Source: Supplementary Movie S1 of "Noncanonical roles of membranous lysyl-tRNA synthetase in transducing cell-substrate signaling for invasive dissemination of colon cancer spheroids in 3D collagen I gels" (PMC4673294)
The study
The authors grow human colon cancer cells as spheroids, embed them in 3D collagen I gels, and test what lysyl-tRNA synthetase (KRS) does in the behaviour of the cells. They compare parental cells with clones in which KRS is knocked down by shRNA or overexpressed.

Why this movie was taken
It shows HCT116 parental spheroids, with their normal KRS level and no drug, as the reference for the other clones. Spheroids were sieved and embedded in 2 mg/ml collagen I; imaging began about 3 h later, at 37°C and 5% CO2. It is a single greyscale panel without fluorescent markers. The printed clock runs from 00:00 to 002:00:00, read here as days:hours:minutes, so about 48 h; the supplement's wording on frame interval is unclear and does not fit this clock. Many frames are repeats. Scale bar 40 µm.

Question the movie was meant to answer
How do the spheroids and the cells at their edges behave over time in the collagen gel?

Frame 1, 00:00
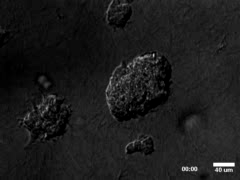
The HCT116 spheroids are clusters of colon carcinoma cells held together mainly by E-cadherin junctions and surrounded by a collagen I network they can grip through integrins. In other work on such cultures, edge cells choose between keeping their neighbours and pulling on the matrix: actin-driven protrusions attach to fibres, myosin contracts, and cells may leave singly or as strands if adhesion to collagen outweighs cohesion. KRS normally charges tRNA with lysine, but membrane-bound KRS has also been linked to tumour cell migration (PMC7073917), through the laminin receptor in earlier reports, which is why the authors suspect a role in this balance. These parental cells, with normal KRS, set the baseline.

About 3 h after embedding, the clusters are intact but not equally engaged with the gel. The largest, roughly 145 µm long, is still compact, its outer cells forming a mostly smooth boundary with only a small bump or two. The neighbouring spheroid of about 90 µm already bristles with short, thin projections and has a curved extension at one corner, so its edge cells are probably probing collagen. The partly visible spheroid has a few short spikes, while the smallest cluster is nearly smooth. No clear dispersal of cells is visible yet; unlabelled relief contrast cannot show junctions or adhesions directly.

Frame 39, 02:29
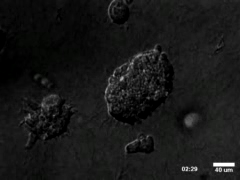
The edge cells are remodelling while the clusters stay cohesive, and the gel between them is already being drawn in: its texture on opposite sides of the field moves closer by about 1-2%. Other tumour spheroids contract collagen before any cell invades (PMC4791242, PMC11069407), so these clusters are probably pulling on it together, although settling of the gel could contribute.

In the large spheroid, some outer cells bulge out: its flank becomes scalloped, and two blunt knobs about 10-12 µm wide appear at one end by 01:29 and are still there an hour later. Ordinary blebs retract within minutes, so these are probably whole cells pushing outward or rounding up; extrusion of dying cells is also possible. None has separated.

The spiky spheroid keeps its grip on the gel. Its corner extension thickens into a blunt arm and its spikes lengthen on one side, while a smooth dome some 35 µm wide, probably several cells, emerges on the opposite side. The partly visible cluster instead loses most of its spikes and rounds up, suggesting that cortical tension and cohesion now outweigh its matrix attachment, although a focus shift may add to the smoothness. Early spikes therefore need not commit a cluster to invasion.

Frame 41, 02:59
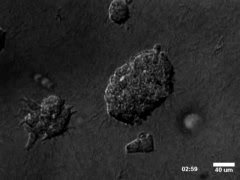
The clusters remain cohesive over this half hour, and most of the change is in how individual edges hold their shape. In the smallest cluster, the lobes draw together: the notch between two cells largely fills, and rounded outlines become straight sides with sharp corners, although a small round bump remains on top. This fits cells enlarging their mutual contacts while actomyosin tension straightens the free edge, perhaps between corners anchored to collagen.

The spiky spheroid keeps its blunt corner arm, and several long, thin projections now stand out beside the dome, so its edge cells are probably sustaining some contacts with fibres. The dome persists, but its newly grainy surface may be partly a focus change.

In the large spheroid, one terminal knob persists while its neighbour is less prominent, perhaps settling back among the edge cells, which makes extrusion less likely for that one. The partly visible cluster stays rounded, and no cell has visibly detached.

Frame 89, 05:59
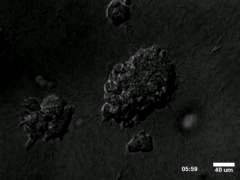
The outer cells of the large spheroid are gaining individual shape without leaving it, so the once-smooth boundary now looks like a row of cells. Along the flank, scallops deepen into rounded lobes about 20 µm across, roughly cell-sized. One corner first draws out to a point near 04:29, then fills into a blunt lobe with short spikes by 05:59. A likely sequence is that protrusions grip collagen first and the cell body follows, while cadherin junctions still hold it. Fine spikes also appear along other edges. Rounding from lower tension between neighbours, or before division, could explain some lobes.

The prominent terminal knob sinks into the contour by about 04:29, which argues against extrusion there. The smallest cluster loses its straight sides and sharp tip, mostly late, so that taut shape was temporary. The spiky spheroid keeps its arm and dome; its long projections look shorter, though the dimming image may hide thin ones. No cell has visibly detached.

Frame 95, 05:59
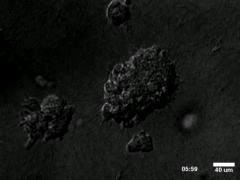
The spheroids show no change here: the clock still reads 05:59, and every lobe, spike and arm matches the previous frame, so this is a repeat of the same moment and no biological time has passed. It cannot tell us whether the cells are stable. The state at 05:59 therefore stands as described: the large spheroid's edge cells are lobed but still attached, the spiky spheroid keeps its blunt arm and dome, and no cell has visibly separated from a cluster. Whether the arm and the new spiked lobe are lasting grips on collagen or brief probes can only be judged once the clock moves on.

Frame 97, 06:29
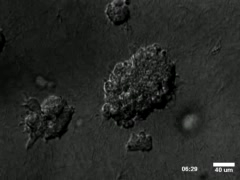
The clusters stay cohesive while their edge cells keep reshaping, and the spiky spheroid shows the clearest sign of sustained traction. Its corner arm has narrowed from a blunt rod into a taper that broadens toward the cluster, as expected if the tip holds collagen while actomyosin pulls the cell body taut behind it. Having lasted for hours, the arm looks more like a stable grip than a brief probe, yet its cell has not left. The dome also persists, and the cells beside it look smoother and more lobed, though the brighter image exposes detail that was hidden before.

In the large spheroid, one rounded flank lobe flattens into a straighter edge, so lobing is reversible, probably as cells re-spread against their neighbours. A knob at the end facing the smallest cluster stands out as rounder but remains attached. The smallest cluster regains a sharp corner, suggesting that its edge tension fluctuates rather than simply relaxing.

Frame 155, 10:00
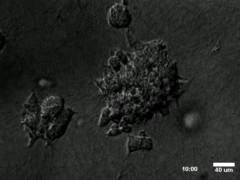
The large spheroid has shifted from bulging to gripping: its edge cells now send tapered protrusions into the gel on several sides, a stronger sign of early collective invasion than the earlier lobes. A rounded flank lobe swells until about 07:29, then gives way to pointed spikes. At the end facing the smallest cluster, one knob stretches into a wedge while its neighbour becomes a short, multi-lobed strand, still apparently attached. This fits protrusions gripping collagen and pulling cell bodies outward against cadherin junctions. Two rounded cells elsewhere on the flank could instead be dividing or being extruded.

The partly visible cluster shifts about 5 µm toward the large spheroid between 07:00 and 08:30 while staying round, although the gel as a whole hardly moves. An arm grows toward it from about 07:59 and reaches its edge only near 09:00, so direct pulling by the arm cannot have started the shift; traction through shared fibres remains possible.

The smallest cluster also draws one corner into a tapered foot by 09:30. In the spiky spheroid the old corner arm shortens, so I earlier overstated its stability; a cell on the other side draws to a point by 07:59, and another foot appears later. Grips are apparently being replaced, while the dome remains smooth.

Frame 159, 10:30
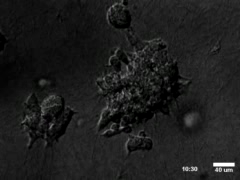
The large spheroid's edge cells are strengthening their outward pull while still attached. The wedge facing the smallest cluster draws to a sharper tip, and the lobed strand beside it lengthens by roughly 10 µm into a taper, with rounded cell bodies following behind. This fits a leading protrusion gripping collagen while cell-cell junctions keep the followers in line. On the opposite flank, a thin spike broadens into a triangular foot, probably as cytoplasm fills behind an adhesion, and a blunt knob nearby becomes pointed.

The two rounded flank cells now look pear-shaped, their narrow ends toward the spheroid and a clearer gap around them. That makes mitotic rounding less likely; they are probably crawling outward or being extruded, but still seem tethered.

The arm toward the round cluster looks broader and still reaches its edge, though contact remains unproven. The smallest cluster rounds into lobes along part of its edge but keeps its tapered corner foot, so one corner stays gripped while tension elsewhere fluctuates. The spiky spheroid keeps its feet and dome almost unchanged.

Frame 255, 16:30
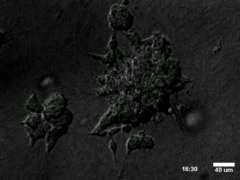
The large spheroid has moved from probing the gel to invading it, mostly as connected cells, and now one that looks almost free. The two pear-shaped flank cells taper outward by 11:29, add a side spike by 13:30, then line up as a strand reaching the round cluster by about 15:30. Such active spreading makes my earlier alternative of extrusion unlikely. This strand and the older arm probably follow aligned, tensed collagen, though the fibres are not resolved.

Near the smallest cluster, the lobed strand joins the wedge's tip. A rounded cell body pushes out of this strand's side at about 11:30 and lies clear of it by 12:00; a thin tether becomes visible by about 14:30, and by 16:30 the cell is a spindle with a long outward process, probably gripping fibres. It is the first likely single-cell escape, although the tether remains; whether division produced it is unclear.

On the opposite flank, one spike extends about 40 µm, forks, then largely retracts, while neighbouring projections lengthen into a bundle roughly 50 µm long. The spiky spheroid instead loses its side foot and rounds into distinct lobes, keeping one thicker foot, so cohesion still dominates there.

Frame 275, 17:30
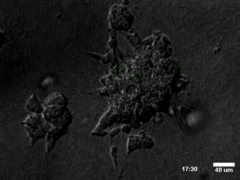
The spindle cell near the smallest cluster is moving outward along its own axis. Its body shifts roughly 10 µm in the hour, most clearly in the second half, as its front reaches deeper into the gel. This fits an adhesion at the tip and actomyosin drawing the body after it. The rear becomes blunt, and a thin thread still links it to the strand behind, so escape is not complete; the thread could be a retraction fibre or a remaining junction.

Leading a strand does not guarantee progress: the neighbouring wedge's tip pulls back about 5 µm and blunts, probably as its grip weakens. Conversely, the strand bridging to the round cluster persists, and its side spike lengthens by several micrometres. On the opposite flank, short spikes open into a broader, triangular foot beside the lasting bundle.

The smallest cluster regains a straighter side, whereas the spiky spheroid barely changes, so invasion remains local to particular edge cells.

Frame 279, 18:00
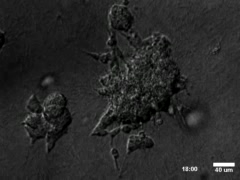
The spindle cell beyond the large spheroid has changed mode: its body shortens into a rounded oval while its long front process stays extended. The body moves little further outward, and the thread behind it now looks longer and more distinct. One explanation is that the rear is contracting around a front still anchored in collagen, part of a stretch-and-contract crawling cycle. Early rounding for division is also possible and would show as a sphere that splits later. The thread means escape is still incomplete.

The cell branching off the bridging strand makes the clearest advance: its spike and body both shift outward by about 5 µm, so the body is following its grip. The strand itself narrows around a rounder bead, consistent with tension or cell redistribution.

On the opposite flank, the triangular foot blunts and partly withdraws, so that spread was temporary, while a small rounded knob nearby protrudes farther, possibly a cell being extruded. The spiky spheroid and smallest cluster barely change.

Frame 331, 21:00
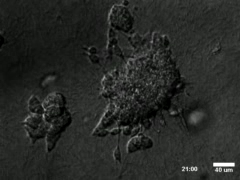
The cell group that branched off the bridging strand has become the leading escape. Its body moves up roughly 20 µm behind a tip that barely advances, consistent with traction against a front anchored in collagen. From about 19:30 it looks lumpy with short spikes, and by 21:00 it is two rounded bodies separated by a clear gap from the strand, with only a fine thread running back toward the spheroid. Two bodies in line already seem present at 18:30, so two cells leaving together is somewhat likelier than a division.

The bridging strand also loses one root: a gap is open by 19:00 as the nearby flank draws back into rounded lobes. A second root still holds, so junctions are probably yielding selectively. At its other end the strand becomes continuous with the round cluster's outline, in one smooth, apparently taut edge, as if the two are now cohering.

The spindle cell stays single and re-tapers, so division now looks unlikely. Its front process shortens while its rear thread persists, and it gains little ground. The strand behind it becomes a row of rounded cells, and the smallest cluster relaxes into a smooth dome. The spiky spheroid barely changes.

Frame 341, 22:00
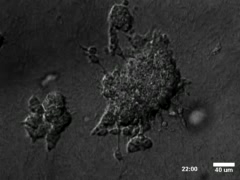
The escaping cells are stretching and contracting without fully breaking their links to the large spheroid. The two-cell group beyond the bridging strand hardly moves, but its front process extends by several micrometres. The thread behind it now stands out as a straight line reaching the lobed flank. It is probably under tension, as a retraction fibre or drawn-out cell process, so I made this escape sound too complete.

The spindle cell rounds up again by 22:00 with little advance, leaving a long, straight thread. Having re-tapered after its earlier rounding, it is probably repeating a contraction cycle, though mitotic rounding remains possible.

The bridging strand's loose lower end pulls up toward the round cluster, and its beaded cells merge into a smoother column. Cohesion is probably drawing them together, while a thin second root still holds.

On the opposite flank, one foot broadens outward into a jagged protrusion, and a small tethered body becomes rounder. The spiky spheroid and smallest cluster barely change.

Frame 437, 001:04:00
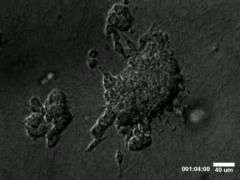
The large spheroid is sorting its edge cells, with some links yielding while others re-form. The two-cell group's rear thread is gone by 24:00, leaving a stub on the flank, so its break from the spheroid is now probably complete. The lower cell briefly sends a tail in a new direction, the front process disappears, and both cells round up by about 26:00. From 25:30 a flank cell extends a spike back toward them and narrows behind it, perhaps reusing collagen opened or aligned by the first pair.

The row of cells between wedge and smallest cluster splits. One part joins the wedge, now a narrow strand, and from about 26:00 a spindle cell some 30 µm long advances beyond its tip, apparently still touching it. The remaining cells gather against the smallest cluster, suggesting locally stronger cohesion.

The earlier spindle cell re-tapers without dividing, further weakening the mitosis reading; its rear thread largely disappears by 28:00, so it may finally be free. Most of the bridging column draws into the round cluster, leaving elongated cells spanning the gap under probable tension.

Opposite-flank projections shorten, and the spiky spheroid loses spikes and rounds into lobes, so invasion remains local and reversible.

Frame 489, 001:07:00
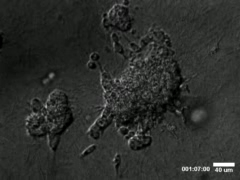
The large spheroid now releases a cell from the tip of an invading strand. The spindle cell ahead of the wedge first stretches while still touching it, then a gap opens around 30:00 and widens to roughly 10 µm by 31:00. The cell shortens as it moves outward while the wedge's end rounds up. Traction on collagen has probably overcome its last junctions, with the recoiling rear helping the body forward. The earlier spindle cell also advances slightly.

Beside the rounded pair, the flank cell draws into a longer, thinner spike that reaches close to them by 31:00. The pair's outer cell first puts out a short process away from the spheroid, loses it by 30:30, then closes on its partner by about 6-7 µm; the partner itself shifts only about 2 µm. Loss of its own grip explains this better than a pull by the spike, which would act first on the nearer cell. The elongated cells spanning the gap lose their broad contact with the round cluster in the last half hour, while a fine line still links it to the second cell.

Opposite-flank projections regrow, and the spiky spheroid's foot sharpens into a taper by about 30:30, so their earlier retreat was only temporary.

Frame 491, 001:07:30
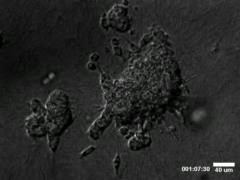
The two cells stranded between the large spheroid and the round cluster are contracting after losing their grip above. Over this half hour their shared body shortens by several micrometres, mostly because the upper end draws back from the round cluster. The upper cell rounds up and the lower becomes blocky, with a sharper boundary between them. With one anchor lost, actomyosin tension probably pulls them in toward the end still held, since a thin tail still runs to the large spheroid. They remain together, so cohesion between them outlasts their bridge.

The earlier spindle cell instead keeps travelling: its body shifts outward by about 3 µm behind its front process, with a tapered rear. The cell released from the wedge barely moves. The flank spike still reaches toward the rounded pair without drawing them in, and the spiky spheroid keeps its foot. Opposite-flank projections look fainter, but the darker image makes retraction uncertain.

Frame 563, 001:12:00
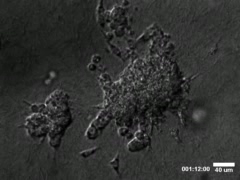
The round cluster is now loosening, and the bridge I described as retracting is being rebuilt. A cell on the cluster's outer side stretches along its edge from about 33:30, becoming a long spindle by 36:00, while other cells separate into distinct rounded bodies. Cohesion is probably giving way to grip on collagen. The two stranded cells part: the upper moves to the cluster, while the lower becomes a spindle tethered to the large spheroid, with a fine line toward the cluster by 36:00. My view that their cohesion outlasted the bridge was premature.

The large spheroid's flank spike appears to part at its base by about 34:30: a gap opens behind it, its owner rounds into a blunt lobe, and a short rod is left beside the rounded pair, crumbling into small pieces by 36:00. It looks more like a torn or abandoned process than one withdrawn by its cell. Meanwhile a straight spike lengthens on the opposite flank. The wedge-released cell stretches with little advance; the earlier spindle cell spreads a side protrusion and becomes triangular, perhaps testing a new direction. The spiky spheroid's foot rounds up as new spikes appear elsewhere, so grips keep being replaced.

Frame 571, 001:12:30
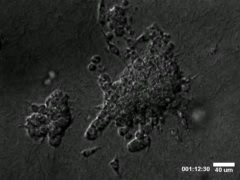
The edge cells are shifting from stretched to compact shapes in this half hour, with few clear advances. The spindle below the round cluster shortens into a teardrop, its body edging a few micrometres toward that cluster while a tail still runs to the large spheroid. Its rear is probably contracting toward a holding front, so the rebuilt link is now pulling on the cell.

The triangular cell loses much of its process facing the spheroid and becomes more compact. The wedge-released cell rounds at its outer end while its inward-pointing tip extends by several micrometres, so a free cell need not keep moving outward.

On the large spheroid's opposite flank, the straight spike shortens and a thin spike beside the smallest cluster gives way to rounded lobes. Nearby, one foot thickens into a spindle, probably as the cell body follows its grip. The spiky spheroid shows fewer spikes and its lower foot looks rounder, although a slight focus change could hide fine projections.

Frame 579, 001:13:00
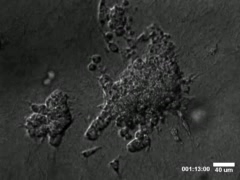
Several edge cells return from rounded to stretched shapes within this half hour, so the compact phase was brief, probably one part of a stretch-and-contract cycle. The large spheroid's blunt flank lobe becomes angular and sends a short point toward the rounded pair, which stays put. This cell is probably probing collagen again after losing its earlier grip. On the opposite flank, the spindle slims and lengthens, with a fine process now reaching farther into the gel, while the small body beside it becomes more compact.

The spindle below the round cluster does the reverse. It shortens into an oval, shifts about 3-4 µm toward that cluster, and its tail to the large spheroid largely fades from view. Its rear link has probably released or thinned beyond detection, favouring the cluster-side attachment.

Among the free cells, the wedge-released one becomes a straighter, sharper wedge with little travel, and the triangular one regains a short process facing the spheroid, so extension alone does not mean progress. The spiky spheroid remains cohesive, with one side lobe becoming more pointed.

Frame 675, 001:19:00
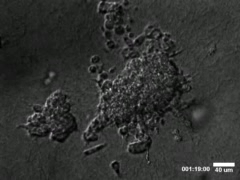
The clusters keep exchanging grips, and the smallest cluster probes the gel again, farther than before. From about 38:00 it sends out a thin, beaded process that exceeds 50 µm by 41:30, then shortens to roughly half by 42:00 with a small knob at its tip. The grip has probably failed, and no cell body followed. Behind it, the round cell facing the large spheroid gives way to a tapered bridge by 42:00, probably under tension.

The round cluster's long outer spindle shortens by 39:00 and rounds up, so the matrix grip I inferred was temporary. The teardrop cell rounds up and joins the row of cells there, as its cluster-side attachment suggested.

The rounded pair separates from about 37:30, its outer cell bearing a thin process away from the spheroid until 41:00, then draws together again by 43:00. Flank cells round up and move out by about 42:00, nearly reaching it. The wedge-released cell becomes a rod about 45 µm long, growing mainly at its inward end, so its centre shifts some 9 µm back toward the large spheroid. The spiky spheroid withdraws its lower foot while a lasting spike emerges on one side and a broad lobe swells toward the wedge strand on the other.

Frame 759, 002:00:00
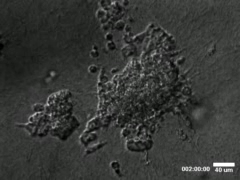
The large spheroid ends the 48 h still exchanging cohesion for grip rather than dispersing. The rounded flank cells that had neared the rounded pair do not join it: from about 45:30 one draws into a spike that persists, and the edge below it straightens, as expected if collagen anchors hold the corners while actomyosin tenses the border. The pair itself separates by then, its upper cell shifting roughly 10 µm toward the round cluster's row while the lower stays.

The wedge strand nearly reaches the cell it released; renewed contact is unproven. The spiky spheroid, cohesive until now, points a foot at this strand from about 43:00, comes within a few micrometres of it by 45:30, then draws back to a blunt corner by 48:00. Its opposite spike persists. The other free cell barely travels. At the end nearest the round cluster, separate lobes merge behind a tauter edge, while the smallest cluster widens and rounded cells replace its tapered bridge.

Since the start, the gel's texture has contracted by about 6-7% in both directions across the field, most quickly before any strand formed, so the clusters have probably been pulling collagen inward throughout. These parental cells therefore show sustained traction but local, partly reversible invasion, mostly as connected cells with few escapes.

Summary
HCT116 spheroids behave as groups of cells balancing cohesion against grip on collagen. Known mechanisms are cadherin junctions, integrin adhesions and actomyosin tension, none of them labelled here. At 00:00 the large spheroid was compact while a smaller neighbour was spiky. By 06:29 the large spheroid's outer cells had become individual lobes, still attached, and the gel had already contracted by about 3%. From about 07:30 to 10:30 tapered protrusions replaced many lobes, and by 16:30 connected strands reached toward the round cluster and past the smallest one.

A cell that left one strand near 12:00 was a tethered spindle at 18:00; a branching group, then still joined to another strand, hung by a thin thread at 22:00. The group's thread was gone by 24:00 and it rounded up; the spindle's had largely gone by 28:00. Another cell separated from the wedge strand around 30:00. Bridges then broke and partly re-formed, and grips were repeatedly replaced. At 48:00 the large spheroid remained one irregular mass with strands and a few separate cells, the spiky spheroid stayed cohesive with one long spike, and the gel had contracted by 6-7%.

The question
The movie answers it partly. Edge cells bulge, protrude, pull outward as strands and sometimes leave, while most cells stay together. The sequence 00:00, 06:29 and 18:00 shows the change from compact edge to lobes to strands; 31:30 shows separated cells; 48:00 shows that the main body persists. Invasion is local and partly reversible, and differs between clusters.

The movie alone cannot show that KRS causes any of this. In the next two movies of the series, probably knockdown clones by file order, the gel strained by less than 1% in about 28 h, against 4-5% here. That fits weaker traction without KRS, but it is one field each, with different cluster sizes and magnification and uncertain clone identity. Without markers, junctions, adhesions and very thin tethers stay unproven.

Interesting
1. The gel contracted before strands formed, about half of the total strain falling in the first 6 h. Other tumour spheroids also contract collagen before invading (PMC4791242, PMC11069407), so invasion may start in matrix the clusters have already tensed. The contraction is well supported; its source is not, since the strain is spread across the field and no cell-free gel is shown. Cell-free gels, beads and myosin inhibition would test it.

2. Early spikes did not predict invasion: the spiky spheroid stayed cohesive while the smooth large one invaded. Yet several strands ran toward neighbours, and near 45:30 the spiky spheroid itself pointed a foot at the large spheroid's strand, then withdrew it. Tensed, aligned collagen may guide cells between clusters. I am moderately unsure, since proximity alone could explain it. Varying spacing, imaging fibres and cutting the gel between clusters by laser would help.

3. Separated cells often changed shape with little net travel. The spindle cell gained nearly 40 µm between 16:30 and 48:00 but under 10 µm of that after 31:30. The wedge-released cell drifted back by about 10 µm, partly with the contracting gel, which helped the wedge strand nearly catch up. Leaving may therefore not be enough for sustained single-cell migration; weak rear release or poor grip could limit it. The limited travel is well supported, its cause speculative. Nuclear and viability labels would exclude division or death, and traction imaging with integrin inhibition would test the mechanism.

